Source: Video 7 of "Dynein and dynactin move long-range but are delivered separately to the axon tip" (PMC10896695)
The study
The authors differentiate human stem cells into excitatory cortical neurons (iNeurons) by inducing NGN2, tag the microtubule motor dynein and its partners (dynactin, LIS1, NDEL1) at their own genes, and film them in axons at near-single-molecule level to ask how they travel.

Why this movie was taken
It is one of a set made to look at transport from the cell body side towards the axon tip. The neurons are 21–23 days post induction, in a microfluidic device. One gene copy of PAFAH1B1, which encodes LIS1, carries a HaloTag (heterozygous, human embryonic stem cell line). The dye JFX 554 (200 nM), which binds the HaloTag, was added only to the somatodendritic compartment; imaging was in the separate axonal compartment, at 37°C. Single panel, one channel; the orange-yellow signal is dye-labelled LIS1. HILO (inclined-light) imaging, 30 ms exposure, 2 frames per second, 361 frames, so about 3 min. Scale bar 10 µm. No clock is printed, and which side of the frame faces the axon tip is not stated.

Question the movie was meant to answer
Does labelled LIS1 move in this part of the axon, and if so, in which direction, how often, how fast and how continuously?

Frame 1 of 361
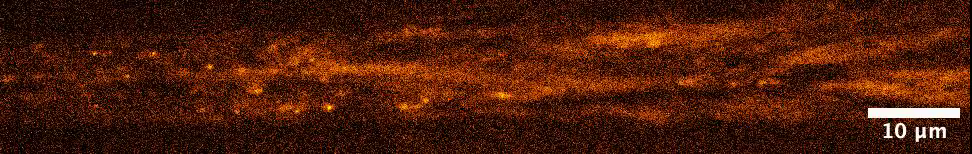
This is a bundle of human cortical axons, and the movie follows LIS1 inside it, the cofactor that helps switch dynein on. Axonal microtubules point their plus ends toward the tip, so kinesins carry material outward and dynein hauls cargo back to the soma. Dynein and its partners are made largely in the cell body and must first reach the distal axon, although axons of other neurons can also make LIS1 locally (PMC5187584). In work with purified proteins, LIS1 opens autoinhibited dynein, favours its assembly with dynactin and an adaptor, and often leaves once the complex runs (PMC10632352).

Because dye was given only to the somatodendritic side, labelled LIS1 seen here most likely came from there, though some dye could have spread along the axon and bound locally. With one tagged gene copy, untagged LIS1 stays invisible.

At the start, LIS1 appears in two forms. Discrete puncta, most numerous in one half of the bundle, are probably LIS1 bound to motor complexes, cargo or microtubules. A hazy signal fills the axon strands and probably includes soluble LIS1, with some out-of-focus light. One frame cannot separate moving from stationary LIS1, or show which way the tip lies.

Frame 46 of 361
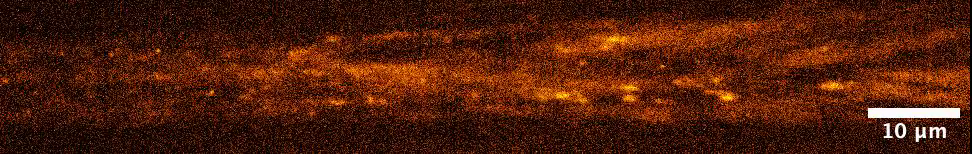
Much of the punctate LIS1 now looks mobile, probably riding on motor-driven cargo within the axons. Over about 22 s, the puncta keep changing position and number along the strands, while the hazy strands hold their place, so the bundle itself is not drifting along its length.

The clearest run lies in the punctum-rich half, where one small punctum advances away from that end of the bundle by about 7 µm in 4 s (roughly 1.9 µm/s), a speed of fast motor transport. Other puncta in the same half wander back and forth by a micrometre or two without getting anywhere, as weakly engaged or opposed motors, or loosely tethered complexes, would. In the opposite half, bright LIS1 moves or is replaced too fast to follow from one look to the next.

The direction of this run may matter. In the companion films of returning LIS1 and dynactin, the long runs go the opposite way, so if the films share one orientation, the tip lies away from the punctum-rich end and this LIS1 is heading outward. The frames here cannot confirm that.

Some bright patches stretch over several micrometres. A 30 ms exposure is too short for transport to smear a spot that far, so they are probably several LIS1-bearing complexes, or elongated cargo.

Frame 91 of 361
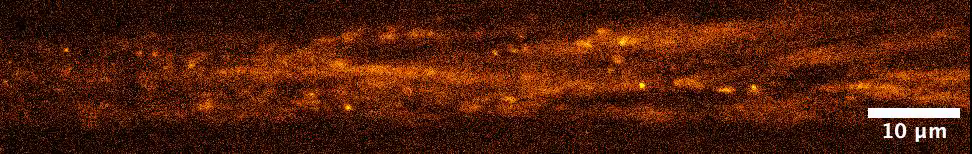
LIS1 now makes a long, fast, nearly unbroken journey. On an upper strand, one punctum travels away from the initially punctum-rich end for about 37 µm in 9.5 s (3.9 µm/s). Nearer that end, another holds still for about 2.5 s, then sets off the same way, covering 12 µm in 4.5 s (2.6 µm/s), as if a motor had just engaged. In the last second a bright punctum on a lower strand starts out in the same direction. If the tip lies that way, kinesin is probably delivering LIS1 outward. Such speed suits vesicle cargo better than the slow outward transport described for dynein in other neurons (PMC4893161).

Movement toward the punctum-rich end is slower or less certain. One punctum creeps back about 5 µm in 13 s (0.4 µm/s). Another, on the lower margin, seems to shift 5 µm in 2 s and then hold for 2 s, but crowding keeps that link tentative.

Other LIS1 does not move. Near the punctum-rich end, one small spot appears about 3.5 s into this interval and stays in place to its end, roughly 19 s; a punctum in the opposite half stays for about 7.5 s and is then gone. These are probably paused or tethered on microtubules or cargo; departure, unbinding and bleaching could each explain the loss.

New bright puncta keep appearing, so the labelled pool is not visibly running out.

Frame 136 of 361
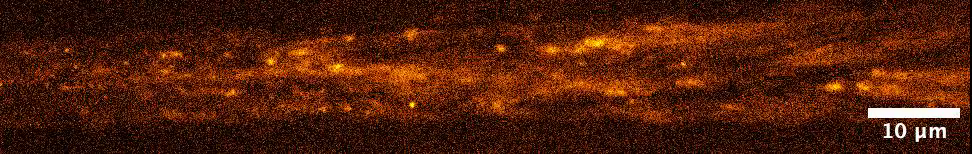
LIS1 continues a fast run away from the initially punctum-rich end, and now also gives a clear run the other way. On a lower strand in the opposite half, a bright punctum advances about 9 µm in the first 3 s (3 µm/s), passes beside a broader stationary patch, and slows about 1 µm farther on. Bright LIS1 then lies several micrometres ahead some 3 s later, but other puncta are close by, so I cannot say it is the same cargo. If the tip lies that way, kinesin is probably carrying this LIS1 outward, though direction alone cannot identify the motor.

At the lower margin near the punctum-rich end, a small, dim punctum moves steadily toward that end by about 6 µm in 5 s (1.2 µm/s). That would be return travel, perhaps LIS1 going back with dynein. Two-way movement is therefore seen here, with the return cargo dimmer and slower.

LIS1 also stays put: the small spot noted before holds for this whole 22.5 s, about 41 s in all. The patch beside the moving punctum's path persists too, perhaps an axonal swelling or held cargo. Moving and anchored LIS1 therefore coexist within the bundle.

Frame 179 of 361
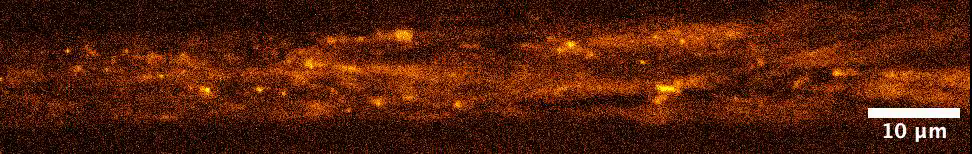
LIS1 moves both ways during this interval, at different paces. On an upper strand, one punctum advances away from the initially punctum-rich end by about 7 µm in 5 s (1.4 µm/s). In the opposite half, another makes its way toward that end in fits and starts, stepping forward and back but gaining about 6 µm over 16 s (0.4 µm/s). Such halting progress would suit cargo on which opposing motors trade control, or a motor that repeatedly lets go; a single continuous haul by dynein would look smoother.

A compact spot on the lower margin shows how local some of this motion is: it jitters within about 1 µm for several seconds, shifts 1.5 µm, then holds for about 6 s before it is lost. That looks like a tethered or stalled complex, not a run.

Holding and moving remain distinct states. A new punctum in the punctum-rich half appears and stays put for the last 8 s, probably paused or tethered, and the long-lived spot has now held for about 63 s. The broad patch in the opposite half also keeps its place, while passing LIS1 changes its brightness and outline. Tip direction, and hence the motor responsible, is not shown by these frames.

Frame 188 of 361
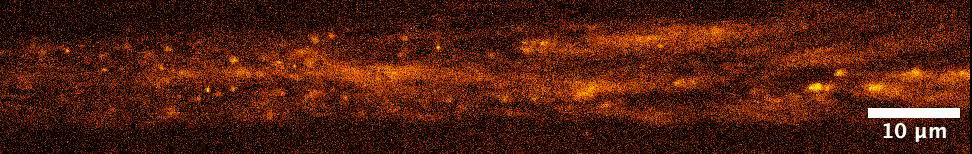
LIS1 now gives a distinctive transport event. In the punctum-rich half, two puncta a little under 1.5 µm apart advance in step along one strand, away from that end of the bundle. They cover almost 3 µm in 1 s and about 5 µm in 2 s, passing a punctum that does not move. Their shared motion suggests two LIS1-bearing complexes on one microtubule track, or on one elongated cargo. At 2–3 µm/s this is motor-driven, and it would suit a fast kinesin if the tip lies that way; I lose the pair afterwards.

The stationary punctum has now held for about 13 s and the long-lived spot for about 67 s, so the anchored and moving pools sit side by side, probably in neighbouring axons.

In the opposite half, bright LIS1 comes and goes beside the persistent patch, which remains. Spots there change substantially within half a second, so fast cargo in that crowded region cannot be linked across longer gaps.

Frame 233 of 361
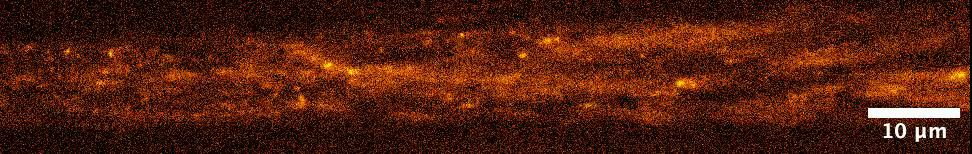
LIS1 now makes the longest run followed so far. From the opposite half, one complex advances away from the initially punctum-rich end by about 43 µm in 18.5 s, starting at 1–2 µm/s and then running at about 3 µm/s for its last 9 s; the link is weakest where it speeds up. In that fast stretch it appears as two spots, at first about 1.5 µm apart, that close up and merge at times, so it is probably two complexes on one track or an elongated cargo. Another run, nearer the punctum-rich end, covers 13 µm in 4 s (3.2 µm/s) in the same direction, while a punctum on a lower strand glides about 7 µm at only 0.7 µm/s. Different motors, motor numbers or loads could give these two paces. If the tip lies that way, this is fast outward delivery of LIS1.

LIS1's anchored state shows a range of lifetimes. The long-lived spot keeps its place throughout, about 90 s in all, which suggests attachment to a stationary organelle or other fixed structure. The punctum that the pair passed stays bright for a further 8.5 s and then vanishes within half a second, about 21 s in all, through release or bleaching.

Where strands converge, a dimmer punctum shifts about 2 µm and then holds for the last 10 s, with fresh LIS1 beside it at the end, perhaps a site where cargo pauses.

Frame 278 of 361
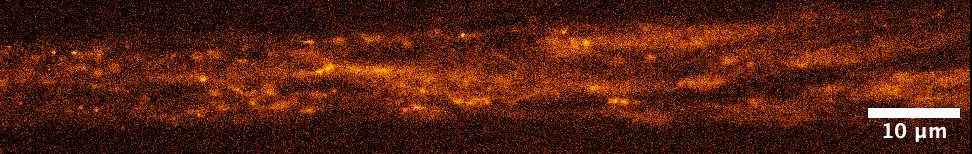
LIS1 now gives a clear run that follows a hold. In the half opposite the punctum-rich end, one small punctum keeps its place for over 3 s, then advances away from that end by about 12 µm in 9 s (1.3 µm/s), stalling once for about 1 s on the way. A motor complex has probably engaged after a pause, kinesin if the tip lies that way.

Return travel is also seen. Near the punctum-rich end, a punctum runs toward that end by about 4 µm in 4 s (1 µm/s), straight through the place of the long-lived spot. That spot, by now about 110 s old, is lost just as the traveller passes. The moving complex may have picked it up or dislodged it, or bleaching may have coincided.

Anchored LIS1 persists elsewhere. On an upper strand, one punctum holds for all 22.5 s, briefly with a second about 1 µm away. At the strand convergence, the dim punctum noted before is often hidden by haze and passing LIS1 but stays within about 1 µm of its place, so it is better read as held than as mere overlap of signals.

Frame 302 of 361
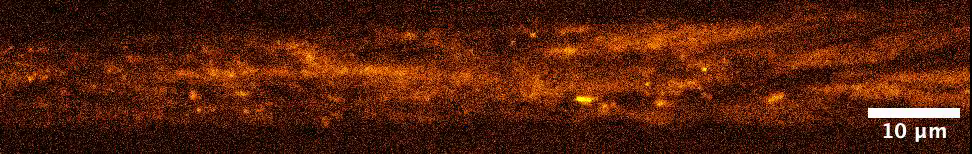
LIS1 now gives its clearest movement so far toward the initially punctum-rich end. On the lower strands of that half, one punctum moves toward the end by about 8 µm in 4 s, the first 5 µm in 1.5 s and the rest at about 1 µm/s, then comes to rest. In the opposite half, another small punctum steps the same way, about 3 µm in 3.5 s (0.8 µm/s), holding briefly between steps. If the tip lies the other way, these could be LIS1 returning with dynein, though direction alone cannot identify the motor.

Movement away from that end continues on a lower strand of the opposite half. A bright punctum advances about 5 µm in 1.5 s (3.3 µm/s), then appears to shift back nearly 3 µm over the next second. Its brightness barely changes, so a reversal is plausible, but several puncta soon crowd the strand. A spot drawn out to about 2 µm holds there for the last second, probably two complexes together or an elongated, paused cargo.

The anchored punctum on the upper strand keeps its place until just before the end of this interval, about 36 s in all, and is then gone within half a second. It was still at some four-fifths of its peak brightness, so abrupt release, departure or bleaching of its last dye fits better than gradual loss.

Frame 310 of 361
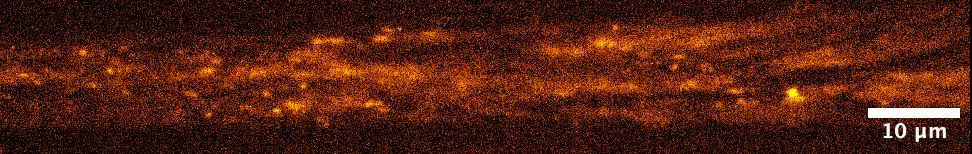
LIS1 keeps travelling toward the initially punctum-rich end. In the opposite half, one small punctum goes on stepping that way along its strand, by about 2 µm over 2.5 s (0.8 µm/s), then nearly 2 µm in the next second, making close to 7 µm over 7 s since it was first seen. Because it is seen at nearly every look, this link is firm, and two-way travel is well supported. If the tip lies the other way, this could be LIS1 returning with dynein, though direction alone cannot identify the motor.

The drawn-out punctum that was holding on the lower strand has left its position within 0.5 s, so a lasting stall is unlikely. Bright spots then appear nearby on that strand, but identities are unclear.

At the bundle's upper margin a new small punctum appears about 1 s into this interval and stays in place, blinking off for single looks, as a few dye molecules on a tethered complex might.

Farther toward the bundle's other end, a very bright LIS1 spot appears and holds for the last 0.5 s, beside a dimmer one. Several complexes or a heavily loaded cargo may be pausing there; this is too brief to call anchoring.

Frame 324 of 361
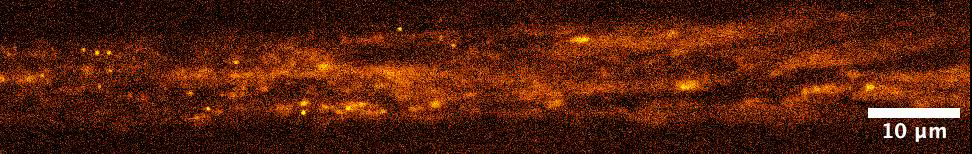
LIS1 is carried on by motors after only a brief stop, so the very bright spot is better read as cargo in transit. It holds for about 0.5 s more, then moves away from the punctum-rich end by about 7 µm in 2 s (3–4 µm/s). A similarly bright spot next lies several micrometres back, within 0.5 s; a link would need about 10 µm/s, so this is a second cargo and not a reversal. Bright LIS1 appears again near that place and holds for another 0.5 s before the strand fills with puncta farther along. Successive cargoes may pause briefly at one spot on this strand and then leave in the same direction.

On an upper strand, another punctum seems to advance 2.6 µm in 1.5 s, then nearly stops for 1 s, suggesting a pause, although neighbours make the link uncertain.

LIS1 also stays anchored: one small punctum at the bundle's upper margin holds for all 7 s. Small puncta recur at a site near the punctum-rich end, perhaps slow or tethered complexes. At the strand convergence, signal still comes and goes.

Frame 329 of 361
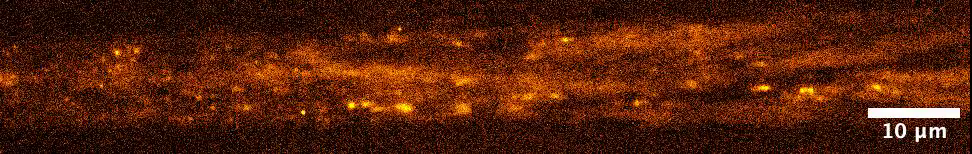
LIS1 complexes now seem to gather briefly and then disperse on the upper strand. The punctum that had nearly stopped holds for another 0.5 s while a second bright one appears 2 µm beyond it. LIS1 next lines about 7 µm of the strand, narrows to a cluster, and is gone from there by the end, leaving a smaller spot 3 µm back. Several cargoes probably met or passed in neighbouring axons; linking that last spot to the cluster would need over 6 µm/s, so I do not call it a reversal.

Near the punctum-rich end, one LIS1 punctum probably creeps about 1.3 µm in 1.5 s away from that end, then stays put for 1 s. The recurring spots there may therefore include slow, pausing complexes, not just tethered ones.

Anchored LIS1 persists: one lower-margin punctum does not move for 2.5 s. The upper-margin punctum drops out for one look and returns in place, perhaps through dye blinking or a focus change. Two-way travel gains no new support.

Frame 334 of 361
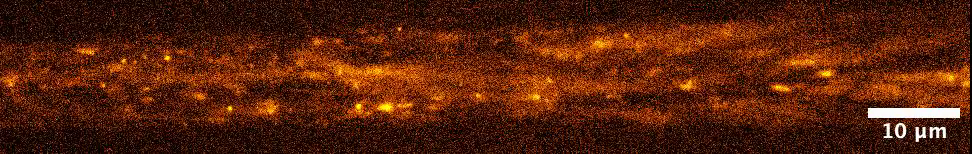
LIS1 again shows a run that ends in a near-stop on the upper strand. One punctum advances about 1.6 µm in 0.5 s (roughly 3 µm/s) away from the punctum-rich end, slows to about 1.1 µm over the next second, then shifts back 0.7 µm. That small backward shift is too brief to call a reversal; the motor complex has probably paused, or a second complex lies close by.

On the lower strand, LIS1 spreads over about 15 µm, then contracts to about 6 µm within 1 s. Several cargoes probably pass or briefly queue in neighbouring axons, since patches near the strand convergence change shape every 0.5 s.

LIS1's anchored pool turns over too. The lower-margin punctum holds for 1 s more and is then lost; the creeping punctum near the punctum-rich end holds for 1.5 s and is lost, each through release, departure or bleaching. The upper-margin punctum returns in place after dimming, about 15 s in all. Return travel gains no firm support in these 2.5 s.

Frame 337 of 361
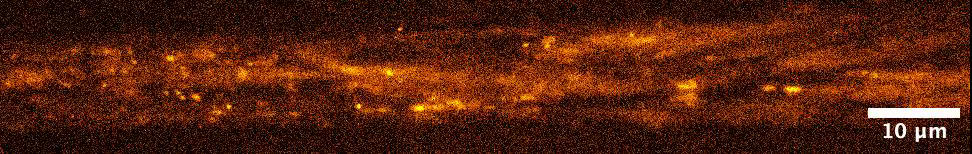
LIS1's anchored and mobile pools now appear side by side, apparently on the same lower strand. One punctum holds its place for all 1.5 s, while bright LIS1 beside it stretches into a line, gives way to a cluster several micrometres farther along, then reappears closer. Linking those groups would need speeds well above 4 µm/s, so different cargoes, probably in neighbouring axons, are replacing one another. That weakens my suggestion of a queue. The steady punctum argues against a focus shift as the cause.

Small puncta at the lower margin and near the punctum-rich end also stay put, and the upper-margin one reaches about 16.5 s. These complexes are probably tethered or paused.

In the opposite half, one bright punctum holds for 0.5 s, shifts about 1 µm away from the punctum-rich end in the next 0.5 s, then nearly stops, with a second appearing 2.5 µm behind. This suits a motor complex pausing between short runs. Return travel gains no firm support in this brief interval.

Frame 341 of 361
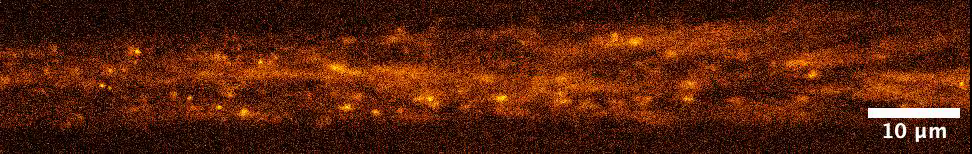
LIS1's brief stops now end quickly, while a smaller anchored set stays put. The punctum that had nearly stopped in the opposite half is gone within 0.5 s, as is the steady one on the lower strand, through departure, unbinding or bleaching. Near the punctum-rich end, one small punctum holds for all 2 s, probably tethered or paused, and the upper-margin spot is still faintly detectable at 1.5 s, about 18 s in all.

At the strand convergence, a bright punctum shifts about 1 µm back, then 1.5 µm forward. Opposing motors on one cargo could do this, but so could passing cargoes.

On the upper strand, LIS1 briefly resolves into several puncta about 2 µm apart, then blurs into a cluster. One may drift about 2 µm in 1.5 s toward the punctum-rich end, seen at each look but among close neighbours, so it adds modestly to the case for return travel.

In the opposite half, the persistent patch loses its bright overlay but never leaves its place, which suits a fixed swelling or held cargo that other LIS1 passes.

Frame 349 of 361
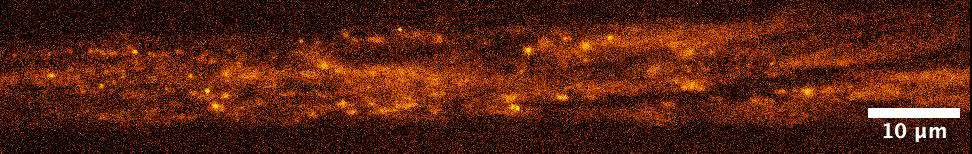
LIS1's anchored pool is the clearest feature of this 4 s. Near the punctum-rich end, two small puncta keep their places throughout and a third does so for the last 3.5 s, while brighter LIS1 changes around them. That third punctum sits, within about 0.1 µm, where an earlier one was held for about 21 s some 70 s ago, so this may be a fixed docking site that LIS1 can leave and reoccupy. Another nearby creeps by about 0.5 µm at a time over the last 2 s. These complexes are probably tethered to microtubules or stationary organelles, or held in paused motors. The upper-margin spot keeps returning at the same position, now for about 22.5 s if it is one complex.

In the opposite half, the persistent patch stays in place. Its outline stretches and it turns compact and bright by 2 s as other LIS1 overlaps it, then it returns to its usual level. It is a steady feature, perhaps an axonal swelling, not one that forms anew.

On the upper strand, one punctum drifts toward the punctum-rich end by about 1.5 µm in 3.5 s, slowly enough to follow look by look. This is return movement of a kind, but too slow for free-running dynein.

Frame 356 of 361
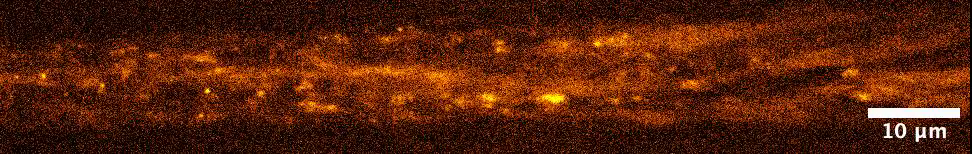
LIS1's small anchored pool holds steady while its brighter, mobile pool keeps turning over. Near the punctum-rich end, two small puncta stay put for all 3.5 s, and the upper-margin spot keeps its place, now for about 26 s if it is one complex. These are probably tethered to microtubules or stationary organelles.

At that same end, one punctum creeps about 1.3 µm toward the end in 2 s, shifts back about 0.5 µm, then holds for 1 s. This suits a weakly engaged motor complex or a tug between opposing motors. It is modest evidence for movement both ways, not for sustained return travel.

On the upper strand, one punctum shifts slightly toward the punctum-rich end, then creeps about 2 µm away from it over 2 s and holds, again as if opposing motors were taking turns. On the lower strand, an intense, elongated LIS1 signal appears within 0.5 s; linking it to its nearest bright predecessor needs over 7 µm/s, so different cargoes probably overlap. The persistent patch stays in place while bright LIS1 passes over and beside it.

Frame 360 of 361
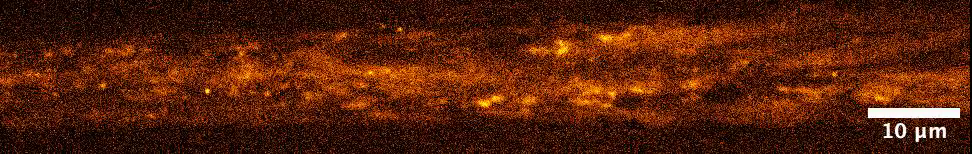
LIS1 ends the sequence as it has mostly been, with a small anchored pool beside a larger, fast-changing one. Near the punctum-rich end, the two anchored puncta do not shift over these 2 s; one has held for about 9 s, the other for longer. The upper-margin spot drops out for one look and returns in place, now about 28 s, which suits a tethered complex that blinks or shifts focus. Another punctum close to that end holds for 1.5 s, drifting by no more than 0.5 µm, and is then lost.

On the upper strand, LIS1 resolves into three puncta 2–3 µm apart, probably separate cargoes. Within 0.5 s they give way to one elongated spot, and the next bright signal is about 5 µm farther on. A link would need 10 µm/s, so I infer no run. The intense lower-strand signal dims in place within 0.5 s, consistent with brief overlap, and the persistent patch brightens once and returns to its usual level.

LIS1 is clearly mobile in these axons, with its longest and fastest runs leading away from the punctum-rich end and shorter, slower ones toward it; these last looks add no new run in either direction.

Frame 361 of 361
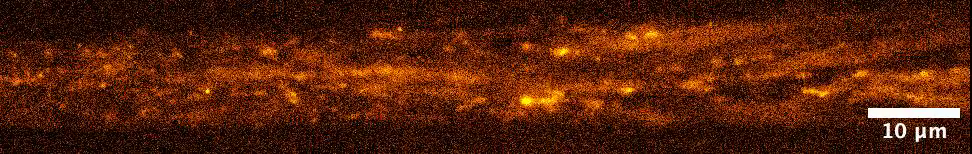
LIS1's anchored pool is unchanged over this last 0.5 s, while most of the brighter LIS1 rearranges. The two small puncta near the punctum-rich end keep their places, as does the upper-margin one (about 28.5 s), even as new, drawn-out LIS1 appears beside it, probably cargo passing a tethered complex.

On the upper strand, one bright LIS1 spot stays put along its axon but becomes compact, so a neighbouring complex has probably left it or unbound. On the lower strand, a bright group lies about 4 µm farther from the punctum-rich end; a link would need more than 8 µm/s, so another cargo has probably taken its place.

The movie therefore supports LIS1 moving both ways, with runs of up to about 40 µm at 1–4 µm/s away from the punctum-rich end and shorter, mostly slower ones toward it, alongside complexes held for tens of seconds. The full event frequency and the motors responsible remain unsettled.

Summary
LIS1 helps switch on dynein, which hauls cargo along axonal microtubules back to the soma. The neuron must supply LIS1 to the axon, and the labelled molecules here most likely came from the dye-fed soma. Throughout the 3 min, LIS1 formed puncta over a diffuse axonal signal that is probably partly soluble protein. That signal rose by about a fifth, with more puncta at the initially punctum-rich end, as continued delivery would predict, though a focus change could contribute.

Some LIS1 travelled far and fast away from that end: about 37 µm in 9.5 s near 30 s, and about 43 µm in 18.5 s near 100 s. Near 90 s, two puncta advanced together at 2–3 µm/s. Shorter runs went the other way, notably around 140 s (8 µm in 4 s) and 147–154 s (7 µm, 0.9 µm/s). Others only wandered back and forth.

A smaller pool was held in place: one punctum for about 110 s, and another for about 28 s until the end. LIS1 therefore seems to divide among motor-driven runs, pauses and tethering, although crowding hides many individual histories.

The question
Largely yes. LIS1 moves, and in both directions. All six runs I could follow for more than about 10 µm (frames 56–64, 58–77, 89–99, 189–197, 195–232 and 240–258) head away from the punctum-rich end, at 1.3–3.9 µm/s. Runs toward it (frames 112–122, 272–280, 281–289 and 295–309) covered 4–8 µm at about 1–2 µm/s, and some puncta crept that way at about 0.4 µm/s. In companion films of returning LIS1 and dynactin the long runs go the opposite way to these, so if the films share one orientation the tip lies away from the punctum-rich end and the long runs are outward deliveries, probably by kinesin. The movie itself shows neither the tip nor the motor.

The best runs were nearly continuous; others began after a hold or included brief stalls. Six long runs in 3 min is a minimum frequency, because crowded puncta prevent complete counting.

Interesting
1. Some LIS1 holds position far longer than the brief pauses, and one site near the punctum-rich end was occupied twice, at 81–102 s and again from 170 s. It could be a docking point on a microtubule or stationary organelle. I am confident in the persistence, less so that the second visit is more than coincidence. Co-imaging microtubules, mitochondria and dynein, with photobleaching, would test attachment and exchange.

2. Puncta sometimes travelled as a pair about 1.5 µm apart (frames 180–184 and 216–228). They could be separate complexes on one elongated cargo, or cargoes sharing a track. Confidence is moderate for the joint movement, low for its cause. Dual-colour imaging with membrane-cargo and kinesin markers in sparsely labelled axons could distinguish them.

3. The long-lived punctum disappeared just as another moved through its place toward the punctum-rich end (frames 272–277). A moving complex might collect or dislodge held LIS1. Confidence is low, because one coincidence could be bleaching. Faster two-colour imaging of LIS1 and dynein, repeated over many such encounters, would test it.

